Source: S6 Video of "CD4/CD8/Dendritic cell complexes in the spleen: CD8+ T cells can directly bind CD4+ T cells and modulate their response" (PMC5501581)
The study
The authors use two-photon microscopy in the exposed spleen of living, anaesthetised mice to study the first encounters between naive T cells and dendritic cells (DCs) carrying their antigen. Irradiated female Rag2-/- mice received bone marrow from male Rag2-/- GFP+ mice, then about 3.5 days later CD4+ and CD8+ T cells, both specific for the male antigen.

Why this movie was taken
It is one of the close-up examples of T cells near an antigen-bearing DC in the red pulp, 4-6 h after T cell transfer. Green: male GFP+ DC. Red: DsRed CD8+ T cells. Blue: CD4+ T cells labelled with CellTrace Violet. Single panel; each frame is a z-stack collapsed to a maximum projection, so overlap in the image need not mean contact in depth. One stack per minute; the printed clock runs from 0 to 34 min. Scale bar 20 µm. White marks lie on two cells; this caption does not explain them (in companion movies white lines are tracks).

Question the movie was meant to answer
How do the CD4+ T cells, CD8+ T cells and DC move relative to one another, which of them touch, and for how long?

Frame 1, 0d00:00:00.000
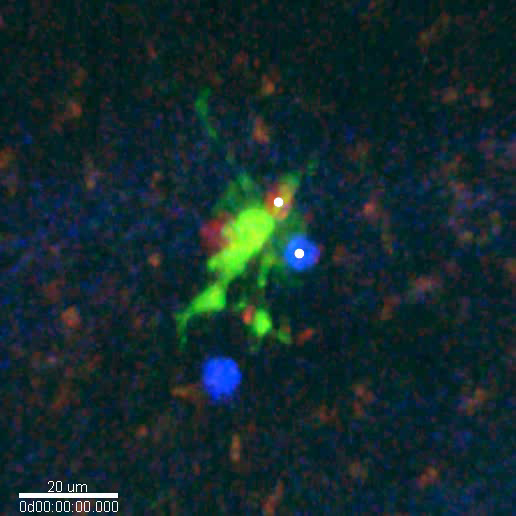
A male dendritic cell (DC) in the red pulp is displaying antigen to two kinds of T cell. Its own male proteins supply peptides for MHC class II, read by the CD4+ T cells, and for MHC class I, read by the CD8+ T cells. The Rag2-/- host makes no T or B cells, so the transferred cells meet the DC with little lymphocyte competition. From other work, naive T cells crawl until receptor signalling and integrin adhesion stop them, and a CD4+ cell can license a DC through CD40L-CD40 to prime CD8+ cells better. The movie tests whether both types hold the same DC together, and for how long.

At 4-6 h after transfer, the DC already has company. GFP fills an elongated body with branching dendrites, which give it a wide area for capturing T cells. A marked DsRed CD8+ cell lies against one end of the body, a probable second on its opposite flank, and a marked CD4+ cell beside its faint processes, about 10 µm from the marked CD8+ cell. Another CD4+ cell sits just beyond the dendrites, apparently unattached. Both CD4+ cells are round rather than stretched as in crawling, which hints at arrest, but projection and a single time point leave contact unproven. Small, dim DsRed-channel specks are probably autofluorescent.

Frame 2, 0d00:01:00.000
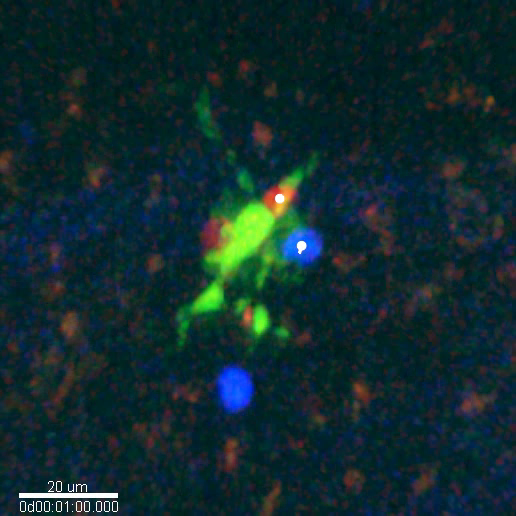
The two marked T cells are holding their places on the DC while the unmarked CD4+ cell shifts beside it, as expected if adhesion, rather than crowding, keeps cells here. Over this minute the marked CD8+ cell shifts by less than 1 µm, about as much as the DC itself. The marked CD4+ cell shifts by 1-2 µm and changes outline slightly, so it is probably adjusting its position beside the faint dendrites rather than leaving. The short tail on its mark shows that the marks are tracks.

The unmarked CD4+ cell moves roughly 3.5 µm, past the dendrite tips rather than clearly away from them: the gap stays at about 3-4 µm. It also becomes a little oval. That weakens my earlier suggestion that its roundness meant arrest. It is slow compared with the 12-15 µm/min of naive T cells in lymph nodes [PMC6743022], so it may be pausing or only weakly engaged. The probable second CD8+ cell stays on the opposite flank. One minute cannot separate stable binding from a brief stop.

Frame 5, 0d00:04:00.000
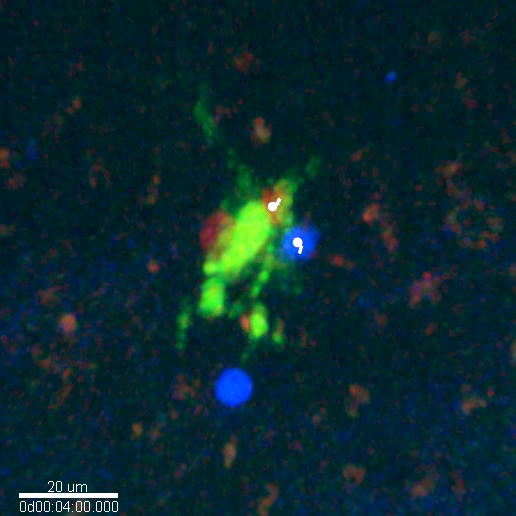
The DC keeps its T cell partners while reshaping its dendrites around a body that hardly moves, as expected of a sessile cell probing its surroundings. One thick dendritic lobe changes from a tapered wedge to a blunt block by 4 min, probably through actin remodelling.

The marked CD8+ cell stays at the end of the body, shifting about 2 µm, mostly in the last minute. Its DsRed becomes dimmer and overlaps more with GFP, so it may have slid under or between DC processes, although a change in depth would look similar. The marked CD4+ cell makes a brief 2 µm excursion toward the CD8+ cell at 3 min, bringing their tracked centres from about 10 to 8 µm apart, then slips back to roughly 9 µm. During the excursion it lengthens to about 1.5 times its width, but across the line to the CD8+ cell rather than along it. This suggests probing by a tethered cell, not a protrusion aimed at its neighbour; direct T cell-T cell contact is unproven.

The unmarked CD4+ cell only wobbles by 1-2 µm and rounds up. A thin dendrite tip reaches to within about 1-2 µm of it by 4 min, so a light touch on the DC is possible but not shown, and low motility alone cannot prove antigen-driven arrest.

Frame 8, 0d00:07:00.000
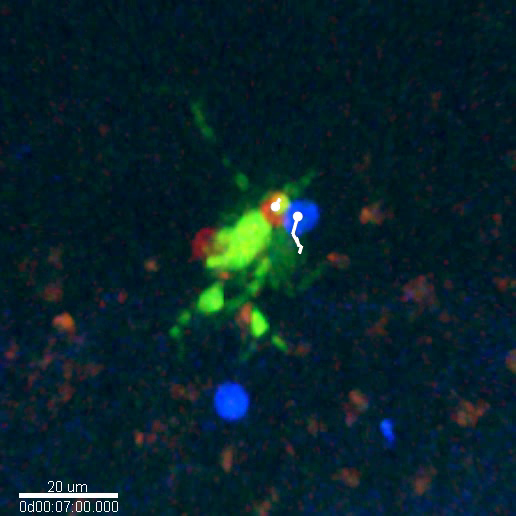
The marked CD4+ cell is crawling along the DC toward the marked CD8+ cell, so the two are now gathering at one end of the same antigen-presenting cell. The CD4+ cell barely moves in the first minute, then covers about 1.5 µm and finally almost 4 µm, bringing the tracked centres from roughly 9 to 5 µm apart. The CD8+ cell shifts less than 1 µm, so the approach is almost entirely the CD4+ cell's. The CD4+ cell leaves a dim GFP haze that stays behind beside the DC body, and arrives where a brighter DC process overlies the CD8+ cell, so it is probably moving over DC membrane while sampling peptide-MHC. Their outlines now abut, but depth could still separate them, and attraction between them is unproven.

The CD8+ cell's DsRed is bright again, so its earlier dimming was temporary. The second CD8+ cell slides 3-4 µm along the opposite flank, away from the marked pair, without leaving. Beyond the dendrites, the unmarked CD4+ cell inches about 3 µm farther from the DC, so it is slow but not fixed. A CTV-labelled fragment, about a third of a T cell's area and probably debris, moves nearly 7 µm in the last minute, so the red pulp itself is not static.

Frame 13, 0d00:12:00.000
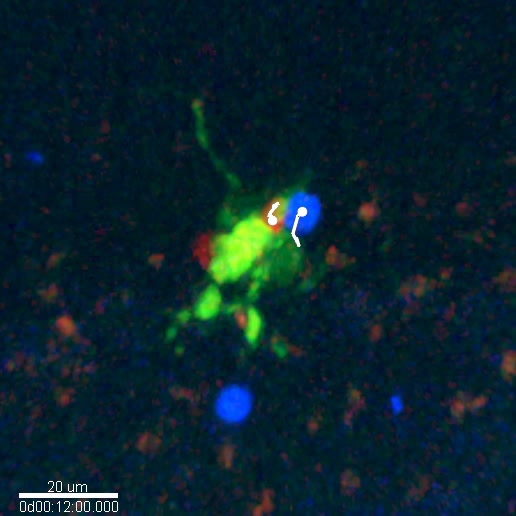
The CD4+ cell has stopped crawling and settled beside the marked CD8+ cell, so the approach has become a five-minute pairing on one DC, as expected if antigen-driven adhesion holds both. The CD4+ cell keeps a nearly round to slightly oval outline and stays within about 1 µm of its new place. The CD8+ cell shifts roughly 3 µm toward the DC body, mostly in the first minute, widening the tracked centres from about 5 to 6 µm without opening a visible gap.

A bright GFP process overlaps the side of the CD8+ cell facing the CD4+ cell and holds its position throughout. It may therefore run over or between them, letting both read the same DC without binding each other; projection cannot settle this. The dim GFP haze that the CD4+ cell left beside the body has become a round patch about 9 µm wide by 12 min, either a swollen lobe of this DC or a second, dimmer male cell.

The second CD8+ cell keeps its flank position, so up to three T cells have now stayed with this DC for 12 min. The unmarked CD4+ cell barely moves either, still clear of visible dendrites, so immobility remains weak evidence of antigen recognition.

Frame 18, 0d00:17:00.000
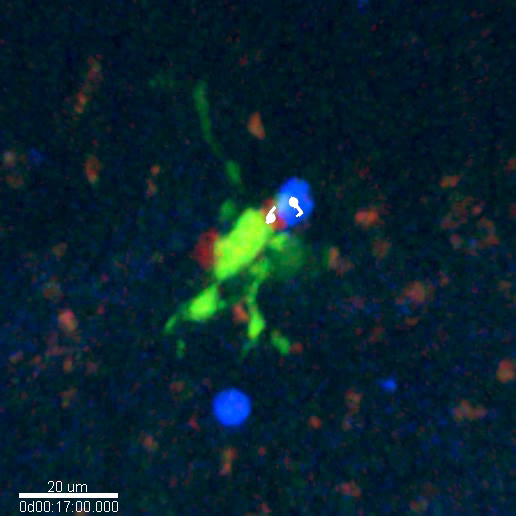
The CD4+ cell, after pausing, pulls itself further round the CD8+ cell without letting go, so the pairing has lasted about 10 min as a mobile attachment rather than a frozen one. It makes one step of roughly 4 µm between 13 and 14 min, then shifts back and forth by only 1-2 µm, alternating between round and slightly elongated. The tracked centres briefly separate to about 7 µm, then return to 5-6 µm as the two outlines overlap.

The step carries the CD4+ cell onto the place where the bright DC process overlay its partner, and from 15 min GFP overlaps the CD4+ cell's inner side. GFP at that spot drops to about half as the cell arrives and then persists. The CD4+ cell has probably moved onto, and partly hidden or displaced, the DC process beside its partner, which strengthens the case that both sample one DC; stacking in depth remains possible.

The DC body stays put while a rounded dendritic lobe stretches into a tapered wedge by 14 min and broadly keeps that form. The second CD8+ cell remains on its flank. The unmarked CD4+ cell again moves less than 1 µm.

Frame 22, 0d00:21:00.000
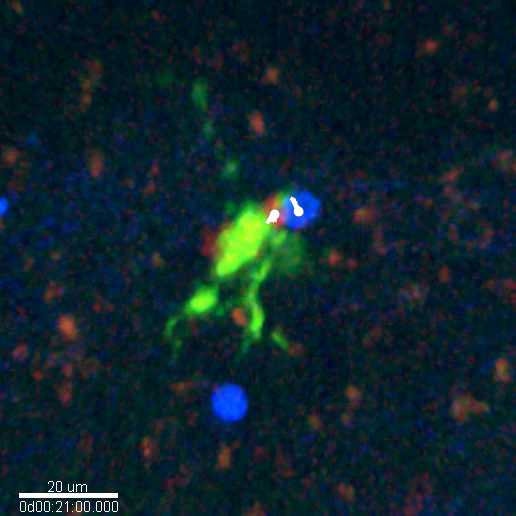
The CD4+ cell comes to rest again beside its CD8+ partner, so the pairing has now lasted about 14 min, and short moves followed by pauses look more like tethered probing than permanent arrest. It shifts about 2 µm by 18 min, then holds to within roughly 1 µm while its outer end becomes pointed and rounds up again. The CD8+ cell moves no more than about 1 µm per minute, and the tracked centres end about 5 µm apart.

GFP persists where the two T cells meet, at the spot it has marked since they paired, and now shows as a strip because the CD4+ cell has moved partly off it. This supports a thin DC process giving both cells peptide-MHC at once, and perhaps carrying CD40 signals, though the movie reports neither signalling nor depth.

The DC's tapered lobe rounds up by 19 min, so that shape was also temporary. The second CD8+ cell remains on the flank but shows less DsRed by 21 min, perhaps partly hidden by the DC. The unmarked CD4+ cell barely moves.

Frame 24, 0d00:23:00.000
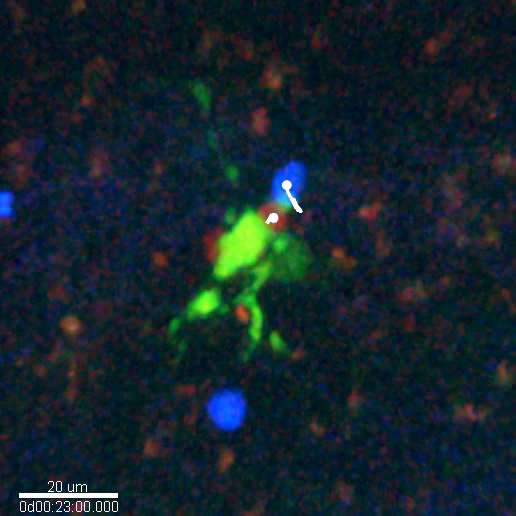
The CD4+ cell swings round its CD8+ partner while its inner end seems to stay attached, so the pair has now lasted about 16 min and still behaves like a mobile tether. It moves about 4.5 µm in the first minute and only 1-1.5 µm in the second, ending on the CD8+ cell's outer side, away from the DC body. The CD8+ cell shifts less than 1 µm, so the widening of the tracked centres from about 5 to 7 µm is the CD4+ cell's doing.

The CD4+ cell is now oval, its inner end narrowed toward the CD8+ cell and overlapped by GFP. That patch lies within about 2 µm of the earlier GFP strip, so the cell has probably pivoted on a DC process, perhaps held by integrins. The stretch may also be the start of detachment.

The second CD8+ cell shows clear DsRed again on its flank, so its dimming was temporary. The unmarked CD4+ cell shifts about 1 µm, about as much as the DC, so the gap between them does not widen.

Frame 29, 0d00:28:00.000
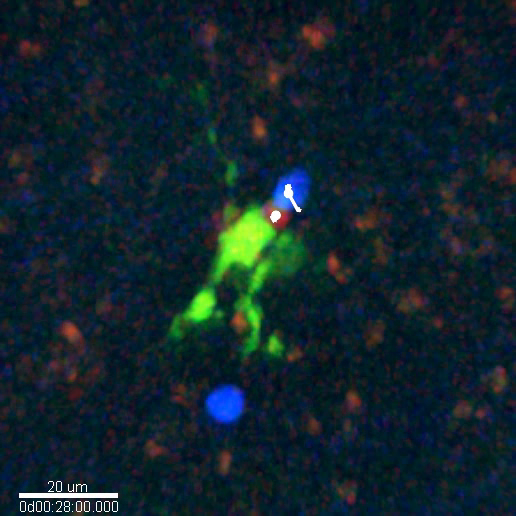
The CD4+ cell stays anchored instead of detaching, so the pairing on this DC has now lasted about 21 min. After its pivot, the CD4+ cell only rocks by 1-1.5 µm per minute. The tracked centres vary between about 5.5 and 7 µm and end near 5.5 µm, while its narrow inner end keeps facing the CD8+ cell. This weakens my suggestion that the stretch began detachment. GFP at the junction persists until 27 min but is weaker at 28 min, so a shared DC process remains plausible but unproven.

The probable second CD8+ cell, which has held one flank of the DC, starts to slide along it. Between 27 and 28 min its DsRed leaves the old site and appears about 3-4 µm nearer the end where the marked pair sits, around a small GFP bead beside the DC body. It is probably crawling over the DC surface without letting go, so this partner too is mobile, although replacement by another CD8+ cell cannot be excluded.

The DC body draws its lower end into a thin neck that meets a dendritic lobe by 28 min, probably through actin-driven remodelling or a branch coming into view. The unmarked CD4+ cell again barely moves. A CTV-labelled object cut off by the field's edge disappears by 24 min; too little of it shows to tell a cell from debris.

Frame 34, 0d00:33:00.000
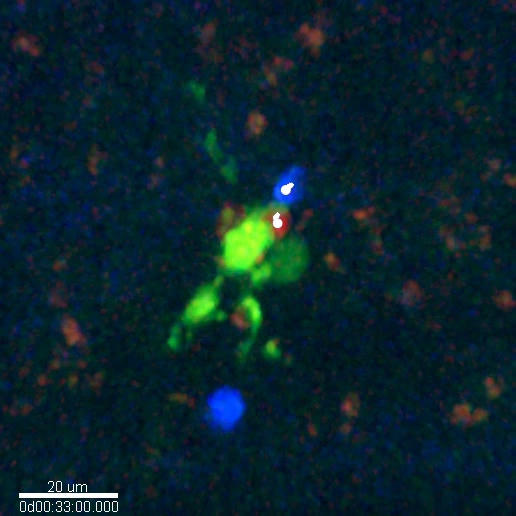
The DC now appears to bridge its two marked partners, supporting the idea that they are held by a shared antigen-presenting cell rather than by each other. Their tracked centres widen from about 5.5 to 8 µm by 32 min, then return to 7 µm. As they part, from 30 min, a GFP process continuous with the DC body shows past the CD8+ cell to the narrow inner end of the CD4+ cell. It is no brighter than the earlier junction signal, so it has probably been uncovered rather than newly grown. Both T cells stay, extending the association to about 26 min, although depth and signalling remain unresolved.

The second CD8+ cell completes its slide by 29 min and then stays at its new place on the flank, about 3-4 µm nearer the marked pair than at 27 min. GFP overlaps its middle because it now lies over or under the small GFP bead that was already there, so the overlap reflects its arrival and not a new DC process.

The DC body becomes more compact, from about 13 to 11-12 µm long, as its lower branches thin near their bases, probably through actin remodelling. Beside it, the dim GFP patch remains round, about 10-11 µm wide and steady in brightness, as a second male GFP+ cell or a swollen DC lobe would be. The unmarked CD4+ cell moves only about 1 µm.

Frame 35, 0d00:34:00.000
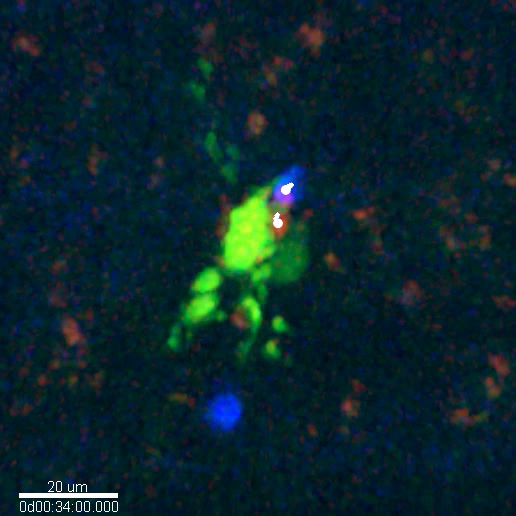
The CD4+ and CD8+ cells are still drawn together on the DC, about 7 µm apart with GFP between them, but this last frame adds no new minute of biology. Its background grain is almost identical to that of the 33 min frame, so it is probably the same stack shown again with some planes displaced. The unchanged positions therefore cannot be counted as another minute of stability, and the observed pairing stands at about 26 min.

The DC has probably not lengthened or sprouted new lobes. Its body edge, dendritic lobe, detached-looking fragments and even autofluorescent specks all gain a second copy about 5 µm away in the same direction. The DsRed now overlying the CD4+ cell's inner end is probably the CD8+ cell's displaced copy, not closer contact or membrane transfer. The loss of part of the unmarked CD4+ cell has the same origin.

Up to 33 min, the movie shows a steady CD8+ cell joined by a more mobile CD4+ cell on one DC, with a probable second CD8+ cell that shifts along its flank. The pairing would allow CD4+ help through the DC, but licensing itself was not observed.

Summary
A GFP+ dendritic cell (DC) in the red pulp keeps its body almost in place while its dendrites change shape, and T cells that can read its male peptides stay beside it. The marked CD8+ cell sits at one end of the DC body for the whole movie, ending about 4 µm from its start. The marked CD4+ cell begins within a dim GFP haze beside the body, about 11 µm from it. It crawls over by 7 min and then stays with it until the last independent image at 33 min, about 26 min. It moves in bursts (13-14 and 21-22 min) separated by pauses, pivoting around its partner without separating, as expected of a mobile tether. GFP marks the place where the two meet from their pairing onward, brighter before 14 min than after, and from 30 min a process continuous with the DC body shows there, so a DC process probably reaches both. A probable second CD8+ cell stays on the opposite flank but slides along it: 3-4 µm away from the pair by 7 min, and 3-4 µm nearer to it between 27 and 29 min. Antigen recognition and CD40L-CD40 help would explain this arrangement, but no signal reports either.

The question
Partly answered. The DC body is nearly stationary, the marked CD8+ cell hardly travels, and the CD4+ cell does most of the moving (0 and 7 min), though it averages only about 1.2 µm/min. CD8+-DC association lasts at least 33 min. The CD4+ cell stays close to DC processes throughout and beside the CD8+ cell for at least 26 min (7, 17, 28 and 33 min). All these durations are minimum values, because associations existed at the start or continued at the end. GFP between the T cells favours a shared DC over T cell-T cell binding, but projection leaves contact unproven. The 34 min frame is the 33 min image again with a displaced copy of some structures, so it extends no duration.

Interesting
1. The unmarked CD4+ cell stays round and slow (about 0.7 µm/min) without visible DC contact, ending only about 7 µm away, partly through tissue drift. A thin dendrite tip came within about 1-2 µm of it at 4-6 min. In the authors' antigen-free control movie, taken later after transfer (24 h), CD4+ cells were elongated and averaged about 3-6 µm/min. The quiet cell may be resting after an earlier encounter, touching an unseen process, or unhealthy. Its slowness is clear and the cause is not. Calcium imaging and non-specific CD4+ cells in the same field would help.

2. A dim GFP haze beside the DC, where the CD4+ cell started, is a round patch about 9 µm wide by 12 min and about 10-11 µm wide later, with steady brightness. It could be a second male cell, in which case the partners might not have shared one DC at the start, or it could be a swollen lobe. I am unsure. Single z-planes, or donor DCs in several colours, would decide.

3. The CD4+ cell pivots about a narrow end near the GFP at the junction. This suggests a small, mobile contact that permits scanning, like the transient 'kinapses' described for the first hours of antigen encounter in lymph nodes [PMC6743022]. I am moderately confident of the pivot but not of the contact. Faster 3D imaging with LFA-1 or actin reporters, plus blockade of LFA-1 or MHC class II, would test it.

